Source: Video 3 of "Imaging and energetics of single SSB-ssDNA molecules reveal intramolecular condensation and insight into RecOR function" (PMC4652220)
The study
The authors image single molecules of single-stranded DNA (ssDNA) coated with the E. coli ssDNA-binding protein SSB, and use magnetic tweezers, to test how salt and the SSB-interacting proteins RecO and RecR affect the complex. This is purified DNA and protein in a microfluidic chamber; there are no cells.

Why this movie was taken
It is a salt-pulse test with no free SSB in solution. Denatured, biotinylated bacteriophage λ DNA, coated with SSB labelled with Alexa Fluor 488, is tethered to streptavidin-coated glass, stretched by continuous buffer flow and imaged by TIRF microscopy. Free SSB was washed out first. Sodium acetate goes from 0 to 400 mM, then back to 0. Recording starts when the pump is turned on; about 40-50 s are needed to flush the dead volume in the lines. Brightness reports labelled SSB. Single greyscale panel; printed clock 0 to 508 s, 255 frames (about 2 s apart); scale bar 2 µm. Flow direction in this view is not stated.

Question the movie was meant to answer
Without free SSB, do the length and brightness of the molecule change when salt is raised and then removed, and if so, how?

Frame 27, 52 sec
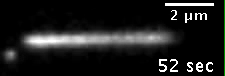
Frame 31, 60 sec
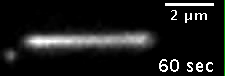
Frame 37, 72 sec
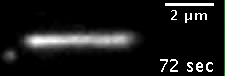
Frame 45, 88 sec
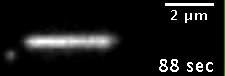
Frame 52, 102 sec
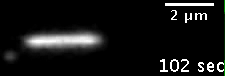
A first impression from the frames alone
Strand compacts to about 1 µm, shorter than a single row of fully wrapped tetramers. Frames show a fall from about 6.3 to about 1.0 µm (blur-limited) with no free SSB. From established sizes, a full-length λ strand carrying fully wrapped tetramers in one row would span roughly 4 µm, so a 35-nt to 65-nt wrapping change does not seem enough. Inference: a second layer of compaction follows wrapping. Candidates are tetramer-tetramer contacts, coiling of screened ssDNA, or hairpins forming in ssDNA left bare by departing SSB. No visible kink in length against time separates a wrapping phase from a folding phase, so the two may overlap.

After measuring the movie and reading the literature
Salt shrinks SSB-coated DNA beyond wrapping: already published
In strong salt one protein-coated DNA strand shrinks from about 6 µm to at most 0.8 µm and stretches out again when the salt is removed, more than tighter wrapping in a straight row would give; this is the source paper's own main result, and the movie does not show the cause.

What was not tested comes first: nothing in these movies can tell protein bridging from coiling or hairpins, and none of the reader's proposed checks could be run.

What is seen is one molecule in one 400 mM pulse. The strand is single-stranded λ DNA coated with labelled SSB, held at one end and pulled by flow. From about 52 s the free end retreats while the tethered end barely moves. Length falls from 6.04 ± 0.10 to 0.81 ± 0.03 µm, then returns to 6.58 µm. The minimum is an upper bound because the strand is clipped and near the blur limit; flank rows give about 0.7 µm. Contrast was rescaled frame by frame, shown by the fixed speck. Normalised to the speck, about 45% of label is missing at the end.

The matched 100 mM movie, same loop, shortens only to about 0.6, so depth follows salt dose. A weak break exists near 68 s and 4.4 µm, against the reader's 'no kink', but salt was still rising.

One straight row of fully wrapped tetramers would be about 4.1-4.9 µm, so the strand is shorter than that. This is the paper's headline: ~12% for this movie, 1.7-fold site size against 13-fold length in N=213 molecules, a wrapping expectation of 3.7 µm, and bridging as the proposed cause. A mitochondrial SSB study sees similar shortening at 400 mM and restates the puzzle. Nothing in the reader's finding is new.

Three results complicate the cause. First, this strand is shorter than the paper's with-SSB data imply: its minimum maps to ~590 mM on Figure 3E. Second, in the paper's N=2 trace mean length is about 4 µm at 450 s with wide spread while this molecule is at 6.5 µm, so full re-extension is shown for one molecule only and the other probably lagged (inference). Both leave room for hairpins where SSB left, although SSB removes hysteresis below 750 mM in tweezers with free SSB present. Third, a floppy row of 5.5 nm beads would extend only 0.54-0.89 µm at 0.3-0.5 pN, the authors' force range, so coiling without bridging could suffice; but the same model underpredicts the zero-salt length (at most 4.8 µm at 0.5 pN), and a 10 nm persistence length gives 1.5-2.0 µm at high salt. It is an inference, not a finding.

Verdict: the observation is real in 1 of 1 movie; shorter than an extended row is supported; a folding layer that follows wrapping is not shown. Already in the source paper.

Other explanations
(1) COILING of a single row at low force, no bridging (~28% as main cause). For: authors estimate 0.1-0.5 pN flow force; condensation weakens with force (L/L0 at 750 mM about 0.74 at 10.7 pN, under 0.2 at 0.5 pN; checks, by eye); a freely jointed 65-nt row of 5.5 nm beads gives 0.54 µm at 0.3 pN and 0.89 µm at 0.5 pN; stiffness of bare ssDNA scales with Debye length. Against: the same model fails at zero salt, where even 20 nm persistence at 0.5 pN gives 4.0-4.8 µm and not the 6.04 µm seen; so stiffness must fall from well above 20 nm to about 3 nm, or the contour or force is underestimated. With 10 nm persistence at high salt it gives 1.5-2.0 µm, too long. (2) HAIRPINS in ssDNA bared by SSB loss (~17% as main cause; likely contributor). For: about 45% label lost here, ~60% by the authors; this strand is shorter than the with-SSB data imply (0.79 µm maps to ~590 mM on Fig 3E, above the 400 mM injected; with free SSB at 400 mM about 1.3 µm, Fig 1-supp 1F, a check, by eye, 35 s after injection); in the paper's N=2 trace mean length is only about 4 µm at 450 s with large spread while this molecule is at 6.5 µm, so the other molecule probably re-extended poorly. Against: similar shortening with 200 nM free SSB (though intensity also drops in the 200→400 mM step); no force-extension hysteresis with SSB until 750 mM; this molecule re-extends fully. (3) FLOW DROP (<5%): Video 2 with the same loop shortens only ~40%; methods state continuous flow; flow itself is not recorded. (4) BROKEN λ FRAGMENT (<5%): no full-length marker, but 6.04 µm agrees with the authors' expected 6.1 µm. Fig 3-supp 2 puts the 0 mM peak near 7 µm, so a somewhat short fragment is possible. (5) DISPLAY ARTEFACT (<2%): contrast scaling cannot move the free end 5.5 µm.

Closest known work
PMC4652220 (opened), the source: same movie, same argument, same bridging explanation; nothing in the reader's finding is left as new. PMC11162770 (opened), nearest other paper: mitochondrial SSB on flow-stretched denatured λ ssDNA with 100 or 400 mM NaOAc shortens 'first rapidly and then slower', all molecules in each field, and it restates that the E. coli compaction exceeds the mode change; different protein. PMC7897507 (passages): many E. coli SSBs on one ssDNA at fixed tension; no salt-pulse collapse in passages read. PMC3919573 (passages): salt-dependent stiffness and pairing of bare ssDNA, no SSB. PMC11947617 (passages): intermolecular SSB condensates. PMC4582245 (abstract only). Left as possibly new: only the untested coiling caveat.

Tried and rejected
First script failed on an end-of-array index, redone. Transverse fits after about 430 s failed as background rose and were not used. Strand brightness as a label count was rejected because of per-frame contrast and clipping. The Video 2 rod fit was rejected where it jumps (440-460 s). Reading salt from length via Fig 3E gave ~590 mM at the minimum, above the 400 mM injected: the map fails quantitatively, and this is now listed as evidence for a contribution from SSB loss. A double exponential degenerated and showed no second phase. The coiling model was tried at zero salt and fell short of 6.04 µm, so its probability was lowered. Searches found no paper fitting SSB-fibre collapse by coiling, a limited search.

